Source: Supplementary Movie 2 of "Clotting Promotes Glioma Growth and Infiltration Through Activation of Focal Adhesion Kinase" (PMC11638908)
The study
The authors embed glioblastoma cell lines and patient-derived glioma cells in three-dimensional gels made of fibrin, clotted plasma or Matrigel basement membrane matrix, and compare how the cells behave in each. They also test the roles of adhesion receptors and their signalling, in culture and in mice.

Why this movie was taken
It belongs to a set of live recordings of cell lines in different gels. This one shows U87MG human glioblastoma cells on day 2 after embedding in fibrin; companion movies show the same cells on days 1 and 3, other cell lines in fibrin, and U87MG in Matrigel. The gel is made from purified human fibrinogen (2 mg/mL) clotted with thrombin and calcium, and covered with medium. No drug treatment is mentioned. Imaging is label-free phase contrast in a single greyscale panel, on a widefield screening microscope; the methods give one image every 10 min over 3 days. Because the gel is three-dimensional, some cells are out of focus. No clock or scale bar is printed; exact start time and scale are not given.

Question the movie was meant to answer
What do the shape, position and number of U87MG cells do over time inside a fibrin gel on the second day?

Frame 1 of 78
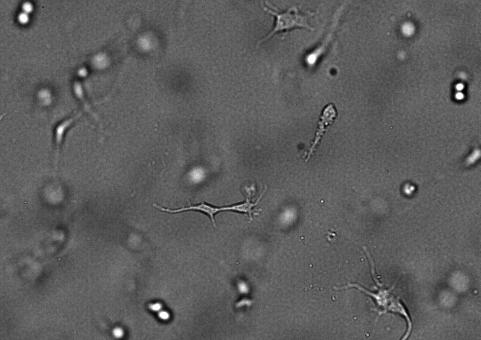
These are U87MG glioblastoma cells suspended singly in a mesh of fibrin, the polymer thrombin makes from fibrinogen. Fibrin carries integrin-binding sites, and in other work αv and β1 integrins let cells grip such fibres, couple them to actin and pull. A cell in this mesh must squeeze between fibres, push them aside or dissolve them, often through plasmin activated at its surface. The recording tests whether fibrin acts as a passive trap or as a scaffold on which tumour cells spread, move and multiply.

By day 2 many cells have already engaged the matrix. The cell near the bottom edge sends out several long, curved processes, a central cell or touching pair is stretched along one axis with branched ends, and another has a broad, granular body drawn into a narrow tail, a polarity that suggests migration, though one frame cannot show direction. Such anchored extensions probably mean that adhesions are bearing load. Other cells remain compact and round, several as tight doublets that could be recent daughters, unspread neighbours or dying cells. Blurred cells lie at other depths, so their true shape is uncertain. The population is therefore mixed and still sparse, leaving most of the gel unoccupied.

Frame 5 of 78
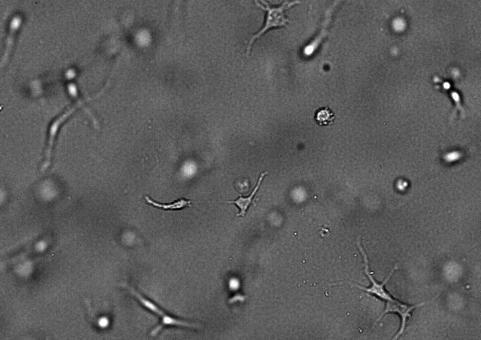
Several cells are finishing division and regripping the fibrin, while another lets go of it. The tight doublets near the lower left and right side stay paired as they lengthen and send out processes, so they were most likely recent daughters rather than dying cells. Rebuilt adhesions and actin-driven protrusion would explain such quick respreading, within about 40 min if the 10-min interval holds. An out-of-focus round cell right of the central pair became two bodies in one step, consistent with cytokinesis inside the gel.

The central pair drew apart on a thinning strand that is now barely visible, and the large branched cell near the bottom resolved into two. Both are probably late daughter separation, though touching neighbours pulling apart would look similar.

The tailed cell withdrew its tail into a nearly stationary body and rounded up, so its earlier shape did not signal forward migration. Mitotic rounding is likely, but its beaded rim leaves blebbing death possible; two daughters would settle it.

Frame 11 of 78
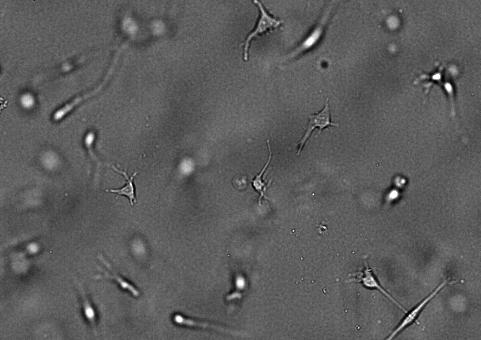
The cells are now crawling through the fibrin by extending thin processes and then bringing the body along. At the left, the cell next to the long curved one sent forked processes away from it; its body followed and contact broke, while the curved cell withdrew its lower end toward its opposite process. The left member of the central pair also moved away behind branched protrusions. This resembles mesenchymal migration, in which adhesions at the front bear load while the rear releases, probably through integrins and actomyosin.

The lower-left pair separated within about 10 min, and the lower-right pair drew apart but stays joined by a thin strand. A compact, elongated cell at the right crossed to the small round doublet and made contact, so encounters form as well as break.

The rounded, beaded cell smoothed and respread as one cell. That corrects my suggestion of mitosis or death: the rounding was a reversible loss of adhesion.

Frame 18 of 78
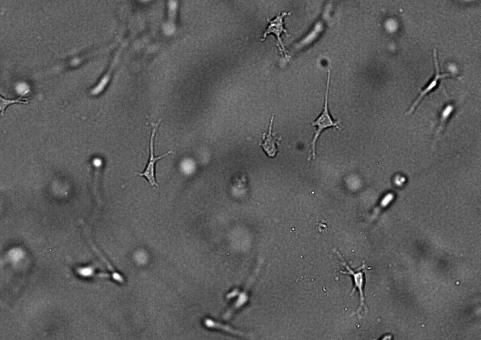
A dividing cell gives the clearest evidence yet that U87MG cells proliferate inside fibrin. Near the top, the long cell beside the granular one withdraws its processes and rounds up over the first two or three images, resolves into two bright bodies within about 40 min at the stated interval, and its daughters are elongating again by the end. Rapid respreading suggests that they quickly rebuild adhesions to the surrounding fibres.

Migration proceeds by uneven cycles of advance and release. The small branched cell at the left moves its body away from a long trailing process, stalls while tethered, then loses that tail in one step; actomyosin tension probably overcame its rear adhesions. The central cell and long curved cell follow their extended processes, a form of guidance the fibres may provide.

The lower-right strand breaks and its spindle cell leaves the field. At lower left, one member of the separated pair makes contact with a different neighbour, the round cell beside it, while its former partner stays apart and moves farther off. A parting daughter can therefore join a new neighbour without returning to its sister.

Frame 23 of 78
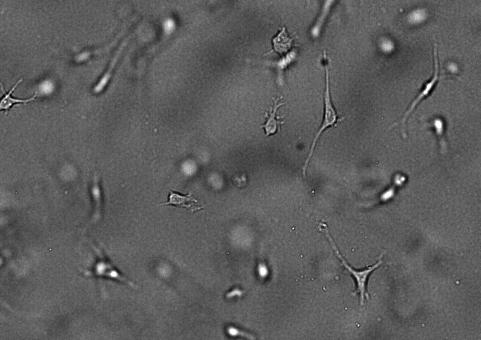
The U87MG cells are steering through the fibrin by choosing between competing processes. The branched cell left of centre first keeps its long upper process while growing a new one down and toward the right. It then loses the old process within one step, and its body moves onto the new side. Traction has probably shifted to the new adhesions, with actomyosin freeing the old rear, so branching lets a cell turn. Above the two touching cells at lower left, a cell body likewise slides down its own process.

The daughters near the top separate: one moves away, the other contacts the granular cell, which has rounded without dividing. The spindle beside the small round doublet also rounds in one step, then respreads as one cell against it, so rounding alone is a poor sign of mitosis here.

Below centre, one cell moves up along its process and away from a small body that has sat beside it since the first image. That body does not move, so it is not a freshly shed fragment; it is probably an inert or dead cell, or debris held in the gel. Other cells elongate almost in place, so extension does not always produce movement.

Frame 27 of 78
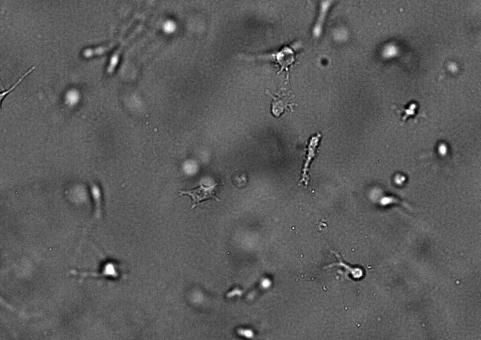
Release now dominates over extension: several cells give up grips on the fibrin and pull in their processes, and where one end holds, the body is carried toward it. In the long bipolar cell right of centre, the lower tip stays almost fixed while the upper process shortens and then disappears within one step. The body slides down toward the tip, its outline turning beaded, probably as membrane slackens when actomyosin shortens the cell.

The Y-shaped cell at lower right breaks from the small body at its upper tip. That body was already there, untouched, at the start and does not shift when it is let go, so it is an object the cell had reached, not a shed fragment, and any pull on it was too weak to move it visibly. The cell then balls up with one branched process left. It may be entering mitosis, but earlier rounding reversed without division.

The upper-right spindle withdraws both ends into a compact body, so retraction need not bring much travel. The spindle beside the round doublet rounds, extends on its opposite side and loses contact, showing fast repolarization.

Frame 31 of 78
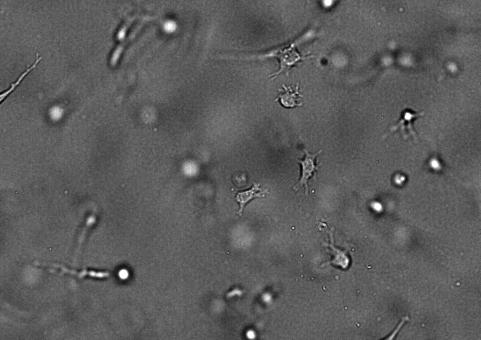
The cells that had let go of the fibrin are now gripping it again, which shows that their collapse was reversible. The bipolar cell right of centre contracts into a smooth, compact body over about 20 min, then sends new processes from both ends within the next 20, with little net travel. The balled-up Y-shaped cell flattens without dividing and extends a process back to the small body it had left, so my suggestion of mitosis was wrong. The granular cell near the top also respreads as one cell. Intact actin and available integrins would probably allow such quick re-adhesion.

The branched cell left of centre uses this cycle to move: it extends toward the right, becomes a spindle, then shortens beneath the small round body. The small right-hand cell instead swaps thin processes around a nearly stationary body, probably probing fibres without a dominant grip.

At lower left, a round body separates from a beaded spindle. Two distinct cells had come together there earlier, so this is more likely neighbours letting go than late daughters parting. At upper right, a blurred cell appears double, but defocus leaves division uncertain.

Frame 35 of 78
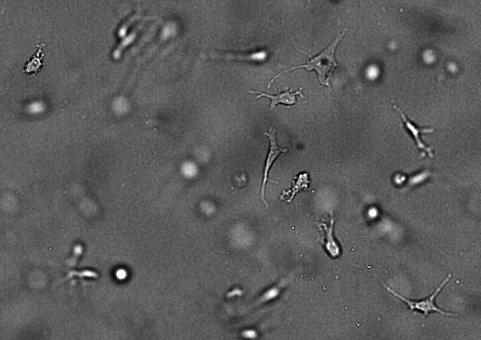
The U87MG cells turn exploratory grips on the fibrin into net movement, showing how extension and release combine into travel. The branched cell left of centre turns by roughly a right angle: it grows a long process away from the small round body, then its mass shifts to the branched new end within one step, leaving a thin tail. The small right-hand cell, earlier only probing, lengthens one process and its body flows into it, probably because adhesions there matured enough to bear traction. At the left edge, a spindle's tip holds while its beaded body slides inward.

The cell right of centre instead collapses into a beaded mass in one step, its second retraction; because it respread before, loss of grip is likelier than death.

Near the top, the granular cell frees itself from the blurred neighbour and spreads broadly, trailing a curved tail. A three-armed cell enters at lower right, so cell counts here partly reflect migration. The blurred upper-right pair has moved apart, compatible with division but not proof.

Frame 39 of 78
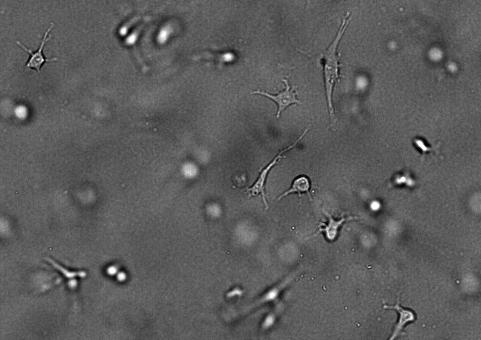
A second clear division shows that U87MG cells keep proliferating in fibrin: the round cell that had parted from the lower-left spindle holds its smooth, bright shape, shows three lobes within one step, then settles into two bodies. The third lobe could be a cortical bleb during cytokinesis or a daughter out of focus; a three-way division is possible but less likely. Neither daughter has respread yet.

The beaded cell right of centre smooths within one step and puts out a few thin processes, which argues against death, but its body stays compact and round, so it has not regained its earlier spread. The left-edge cell recovers further, respreading into a star.

The branched cell left of centre lets a side process win: its upper process disappears in one step and the new branch lengthens, yet the body slides back toward the old rear. A long process therefore does not dictate direction; the balance of adhesion and contraction probably does.

The granular cell drops its curved tail and realigns as a spindle, while the small right-hand cell, recently travelling, retracts into a compact body.

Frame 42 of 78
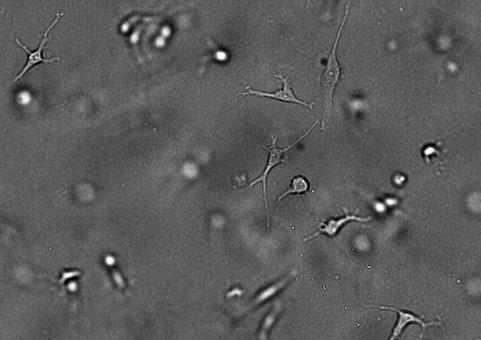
The lower-left daughters are completing separation: they move apart over successive images, and the lower one elongates by the end while the other stays round. No third daughter emerges, weakening the idea of a three-way division. At upper left, a blurred cell lengthens, then resolves into two bodies, probably another division, although defocus leaves overlap possible. The bright round cell at the right also becomes paired, most likely because a neighbour joins it: the mobile cell that had been touching the small immobile doublet leaves it in the same step, and the doublet remains.

The branched cell left of centre reverses again: its body climbs into the upper process while its lower process lengthens. It probably keeps grips at opposite ends while actomyosin shifts the body between them.

The Y-shaped cell right of centre, which had also collapsed earlier, stretches into a bipolar form, whereas the twice-collapsed cell above it stays compact and round with one lower process. Recovery from collapse is therefore uneven. The upper-left star and the lower-right three-armed cell lengthen processes around nearly stationary bodies, and the tailed cell near the top rounds up, so fibrin grip remains asynchronous.

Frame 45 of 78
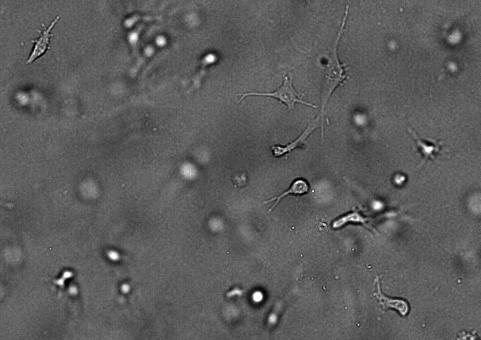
The U87MG cells are releasing their rear grips and letting the remaining anchor set where the body goes. The branched cell left of centre still holds its long lower process at first, loses it within one step, and its body is then drawn toward the upper process that reaches the long cell near the top; actomyosin shortening against that surviving anchor would explain the pull. The Y-shaped cell right of centre likewise withdraws its rear process and advances behind branched tips, moving off the small immobile body it had been lying against and leaving it in place. The compact cell above it keeps its single, now forked, tail. The three-armed cell pulls in two arms and gathers into a rounded body with one tail.

The upper-left star collapses into a beaded strand in one step, then recovers as a spindle within about 20 min.

Near the bottom, a blurred spindle becomes a smooth, bright sphere in one step and stays round. Mitotic entry is likely, but no daughters have appeared. The lower-left daughters keep separating. The right-hand pair merges into one outline, then a round body shows again beside blurred processes, which fits two cells overlapping at different depths better than division.

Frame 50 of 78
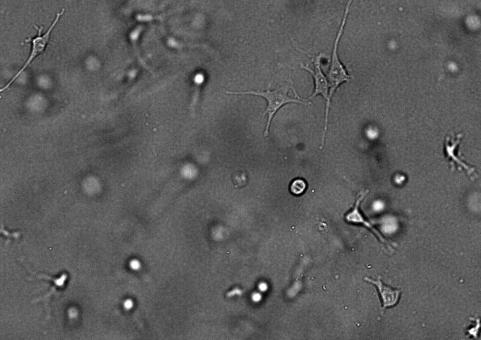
Two U87MG cells are now at different stages of mitosis, the best-resolved evidence so far of proliferation within fibrin. The central round cell is the one that collapsed twice and has stayed compact for about two hours since. It withdraws its forked tail over about 30 min, becomes a smooth sphere, then shows a straight bar across its middle for the last two images. This is probably a metaphase plate, chromosomes aligned on the spindle, so its second loss of grip led into mitosis without respreading in between. Whether that collapse was already part of mitotic preparation cannot be told from shape. The bright sphere near the bottom splits into two round daughters after staying round for at least about 50 min, confirming the suspected mitotic entry.

Migration continues alongside. The branched cell, its lower process gone, carries its body up against the long cell near the top and spreads new processes there, supporting traction toward the surviving anchor. The small right-hand cell fans out processes, loses its trailing one in one step and moves toward the fan. The upper-left spindle instead mainly lengthens, while the lower-right cell rounds briefly and respreads without dividing.

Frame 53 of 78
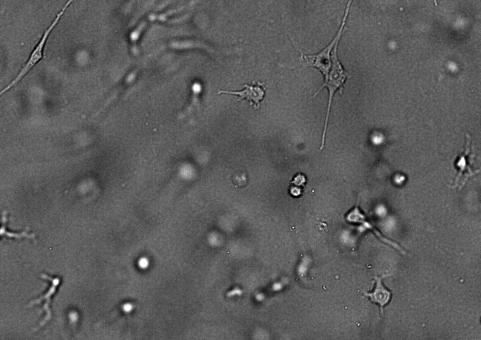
The central U87MG cell completes mitosis, confirming that its midline bar was a metaphase plate. It lengthens in the first step, consistent with anaphase, then is cleaved into two round daughters by the next image. By the last, both have rough edges, probably cortical blebbing or the first protrusions as they regrip fibrin. The near-bottom daughters, born earlier, stay round for two more images, then draw apart and lengthen along their shared axis, so re-adhesion lags behind cytokinesis.

Non-dividing cells keep remodelling their grips. The three-armed cell left of the pair near the top loses two arms in one step and gathers into a beaded body toward the surviving arm, whose tip barely moves, again fitting contraction against a remaining anchor. The branched cell now presses against the long cell and spreads away from it. The small right-hand cell compacts, then sends out thin processes; the lower-left cell elongates.

Beneath the Y-shaped cell right of centre, a second blurred body appears, from either division or a cell arriving at another depth.

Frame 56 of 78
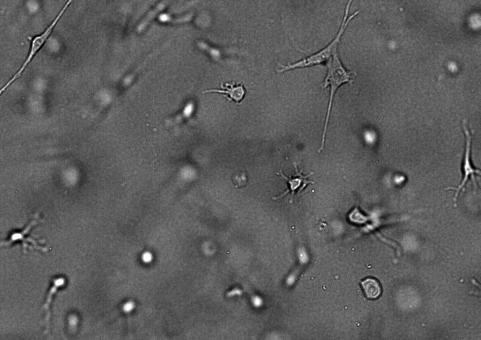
The newborn U87MG cells are regaining their grip on the fibrin. The central daughters stay round and paired for one more step, then within about 20 min form a compact body with thin processes radiating on all sides, probably actin-driven probes testing fibres before one direction dominates. Only one outline is now clear: one daughter probably lies above the other, though failed cytokinesis and rejoining cannot be excluded. The near-bottom daughters keep separating, and the upper one lengthens until it meets a neighbour.

The branched cell near the top reaches away from the long cell, merging several short protrusions into one long, tapered process, although its body has not yet left. The beaded cell to its left advances with its process: tip and body both shift the same way, so this arm now leads rather than merely anchors. The small right-hand cell lengthens again.

Conversely, the lower-right cell withdraws its arms one by one and becomes smooth and round. Its nucleus still seems visible, so this could be early mitotic rounding or another reversible release.

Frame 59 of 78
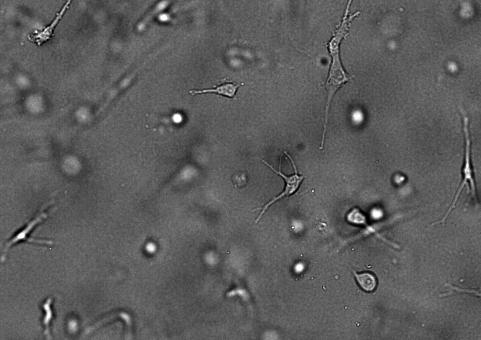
The U87MG cells are narrowing many tentative grips on the fibrin to a few stronger ones. The central newborn cell drops most of its short radial probes, while the lower process and three upper ones lengthen and its body flattens. Probably only adhesions that mature under tension keep their actin-filled processes. Still only one outline is clear, so the second daughter's fate remains unresolved.

The branched cell near the top gives up the process it had pushed away from its long neighbour: the tapered arm vanishes in one step, and its increasingly beaded body slides up the opposite process. A long process was again no guarantee of movement along it. The upper-left spindle likewise loses its lower process and contracts, beaded, toward its upper anchor. The cell between them instead keeps advancing behind its leading arm as its surface smooths.

The rounded lower-right cell keeps a visible nucleus and sprouts brief spikes, leaving one point. A nucleus this distinct suggests that its envelope has not broken down, but the cell could still be preparing for mitosis or merely between grips. A blurred cell near the bottom rapidly unfolds from a sphere into a long arc, showing fast respreading.

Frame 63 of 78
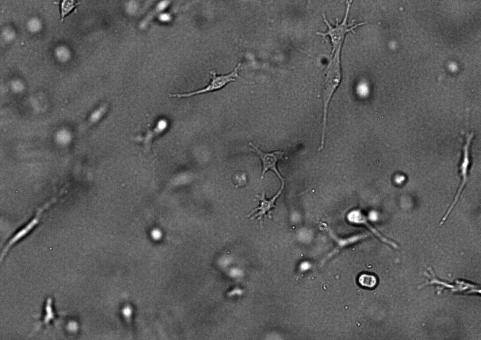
The lower-right cell is dividing, which explains its rounding. It loses its last point within one step, stays round, then shows a metaphase plate across its middle; by the last image the cell has lengthened and two parallel bars lie apart, the sister chromosome sets of anaphase. About 10 min separates plate from anaphase at the stated interval, and cleavage has not yet occurred. In other work, HT1080 and MDA-MB-231 cells in collagen often stay elongated throughout mitosis [PMC4872764]; this cell, like the other clearly focused dividing ones here, rounds fully first.

The central newborn cell resolves into two bodies, each with its own processes, pulling toward opposite ends of a curved strand. This favours two overlapping daughters over lasting failed cytokinesis, although traction could also be finishing an incomplete separation. Whether the strand is a cytoplasmic bridge or an adhesive tether is unclear.

Elsewhere, the left-edge cell drops its side arm and becomes a spindle, the branched cell near the top smooths and fans out new processes, and the blurred arc near the bottom retracts into a compact body, so its spreading was transient.

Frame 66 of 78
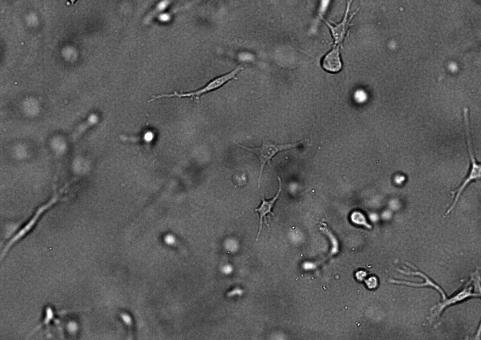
The central daughters finish parting as separate, motile cells, which settles the doubt about failed cytokinesis. The curved strand between them thins over two images and is broken by the third, while the upper daughter flattens onto three long processes and the lower one trades many short spikes for a few longer ones. Opposing traction on fibrin probably helped snap the link, although abscission of a cytoplasmic bridge would look the same.

The lower-right cell cleaves within one image of anaphase, and its daughters stay round and paired for the next 20 min, not yet regripping.

Other cells let go abruptly, either in release or on the way into division. The long cell near the top drops its lower process in one step and its body gathers into a smooth teardrop against the branched cell, where its remaining attachment probably lies; early mitotic rounding is possible. The tailed, formerly Y-shaped cell above the new daughters withdraws its tail with little body movement, which could mean the same, and its blurred three-armed neighbour loses an arm. The right-hand spindle instead widens and shifts outward, lengthening its upper process.

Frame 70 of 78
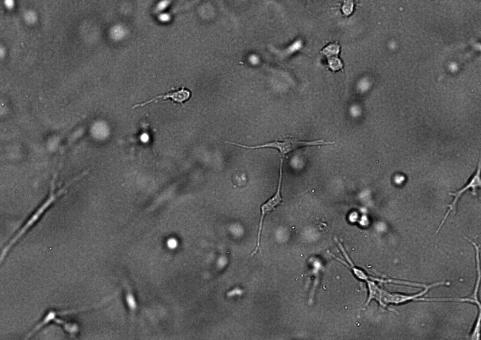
A cluster of divisions shows U87MG cells multiplying in fibrin without losing their ability to regrip it. The teardrop cell near the top detaches from the branched cell, rounds with a faint internal bar, probably the metaphase plate, and cleaves about 20 min later; its daughters already have rough, protruding edges. A blurred sphere beside it also splits, and its halves separate. The tailed cell right of centre rounds and becomes two bodies too, so its tail withdrawal was probably part of mitotic rounding.

The lower-right daughters respread within one step, then lengthen into contact with the branched neighbour, forming a connected chain. The central daughters meet again: the lower one extends a process onto its sister by the third step, and the link straightens, suggesting tension. Contact does not show renewed cytoplasmic continuity.

The upper spindle becomes beaded, loses its upper grip and contracts toward its remaining tail.

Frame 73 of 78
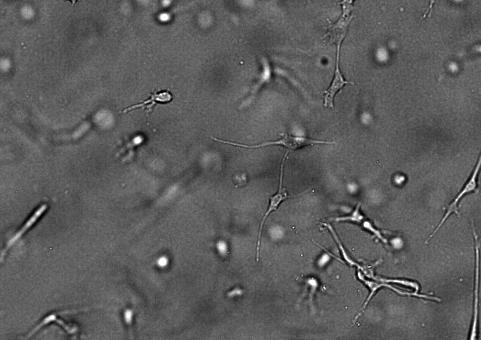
The newborn U87MG cells are quickly regaining grip on fibrin and using it to pull apart. The near-top daughters elongate within one step, then spread fan-like edges at their outer ends while the strand between them lengthens and thins, all within about 30 min. Opposed traction is probably stretching a late cytoplasmic bridge, although an adhesive tether would look similar. The pair right of centre also respreads in one step and sends out processes, so its division did not leave it trapped.

The lower-right chain shows the opposite outcome. A bright bulge appears at its outer end, then the link to the right-edge cell is lost in the next step; the chain end draws back and the released neighbour straightens into a spindle. Tension probably exceeded the contact's strength.

The left-edge cell loses its forked end and shortens into a rod. The upper beaded cell advances with its tail tip, making that process a leading one. The central daughters stay close, with only small adjustments.

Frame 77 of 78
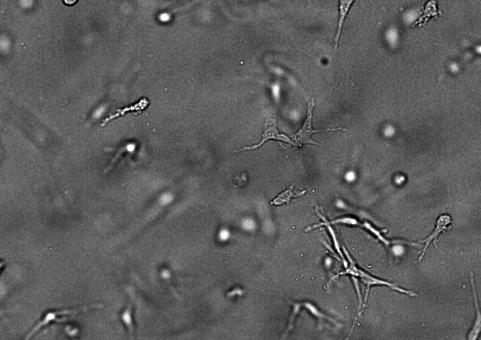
The U87MG daughters finish separating and become independent movers in fibrin. The strand between the near-top pair breaks in the second step, leaving the upper daughter with a tapered rear. The lower one flattens into a star, then travels down within about 20 min to meet the upper central daughter, so separation leads straight into migration and a new contact.

The central sisters' link instead holds for three images while the lower sister's outer process shortens, then disappears in one step. That sister loses its outer process too and shrinks nearly in place, probably because grips failed at both ends, leaving no anchor to pull toward.

The right-edge spindle drops its upper process and gathers toward its surviving lower tip, where the pair right of centre reaches it with a thin process. The upper beaded cell slides on behind its leading tip, the left-edge rod withdraws from view, and a compact cell near the bottom unfolds into a two-armed arch. Fibrin thus still supports movement, but individual grips remain short-lived.

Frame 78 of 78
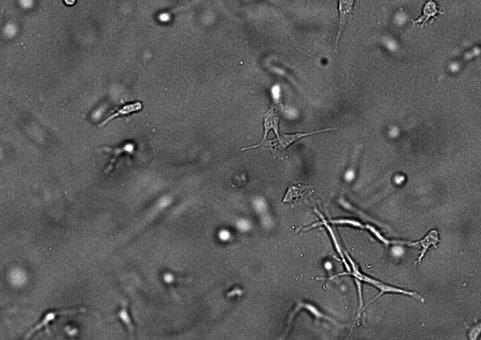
The U87MG cells end the recording still exchanging one grip on the fibrin for another, each within a single image. In the newly touching pair near the centre, the right-hand cell loses its upper process and its body realigns along the outer one as a tapered spindle. Its neighbour narrows and gathers upward between two legs, with a thin sheet spread where the cells meet. Contact therefore neither stops remodelling nor clearly drives them apart yet.

The lower central sister, which had shrunk almost in place, flattens into a wedge with fine projections on one side, so its loss of anchorage was again reversible. The right-edge cell draws its body toward its held lower tip and its contact with the chain, consistent with contraction against surviving anchors. The long process in the lower-right corner disappears, leaving a rounded body, while the upper-right beaded cell smooths and respreads.

Across the movie, fibrin supported division, respreading and migration, although cells entering and leaving the field and defocus prevent a firm growth rate.

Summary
U87MG cells in fibrin cycle through gripping, pulling, releasing and regripping, and they divide without leaving the gel. Assuming 10-min images, the 78 frames span about 13 h. That is not a full day, so the spacing may differ.

At the start, isolated spread cells coexist with compact ones. By about 1.7 h (frame 11), bodies follow extended processes. From about 3.7 h (frame 23), cells turn by losing one process and shifting toward another, and several collapse and respread. Actomyosin pulling against integrin grips on fibrin probably drives this, but neither was imaged.

Clear divisions occur near 2–3 h (to frame 18), 6 h (frame 37), 8–8.7 h (frames 49–53), 10.3–10.8 h (frames 63–66) and by 11.5 h (frame 70). Daughters typically respread within tens of minutes, stretch and break links, then migrate or meet neighbours. By the end, cells at lower right form a branched, connected group.

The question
This movie answers the question partly. For shape and position, the answer is clear: cells alternate between round, spindle and branched forms and move by uneven extension and retraction (frames 11, 23, 35, 45), with frequent turns and reversals. Most individual shapes last only tens of minutes.

For number, division is certain, best shown by the metaphase plates and cleavage in frames 49–53 and 62–66. More spread, in-focus cells are present at the end than at the start, but immigration and focal changes contribute, so I cannot give a growth rate. No death was clearly seen, though a few small bodies stay inert throughout. There is no matched day-2 gel without fibrin. The study's day-1 recordings are suggestive: several cells in fibrin already have long branched processes by its frames 8–20, whereas most cells in Matrigel stay round to about its frame 40 and then extend processes close to where they began. One field each, with no printed clock, cannot show that fibrin causes the difference.

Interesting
1. Rounding has two fates. Some cells collapse, often with beaded surfaces, then respread undivided (tailed cell, frames 5–11; Y-shaped cell, 27–31; left-edge cell, 32–39); others divide. One cell did both: it collapsed and respread (26–34), collapsed again (35), stayed compact for about two hours and then divided (49–52). In other work, partial loss of adhesion makes non-mitotic cells round by an actomyosin route resembling mitotic rounding [PMC10165398]. The outcomes are certain, the cause is not. A histone reporter with labelled paxillin and myosin would separate them.

2. Losing one process often sends the body toward the remaining one (frames 23, 27, 45), yet frame 39 shows a body sliding away from the growing process. Direction may depend on which adhesion survives, not on process length. I am moderately confident; laser-cutting single processes, with and without myosin inhibition, would test it.

3. Five small inert markers share one drift of the whole field in the first hours, then stay within about a pixel of their places from frame 27, less than a tenth of a rounded cell's width. One of them, right of centre, does not shift visibly even when a cell's process touches and then leaves it (frames 22–27). Traction may deform fibrin too little or too locally to see, or the touch may bear no load. I am unsure; labelled fibrin and embedded beads would map the strain.

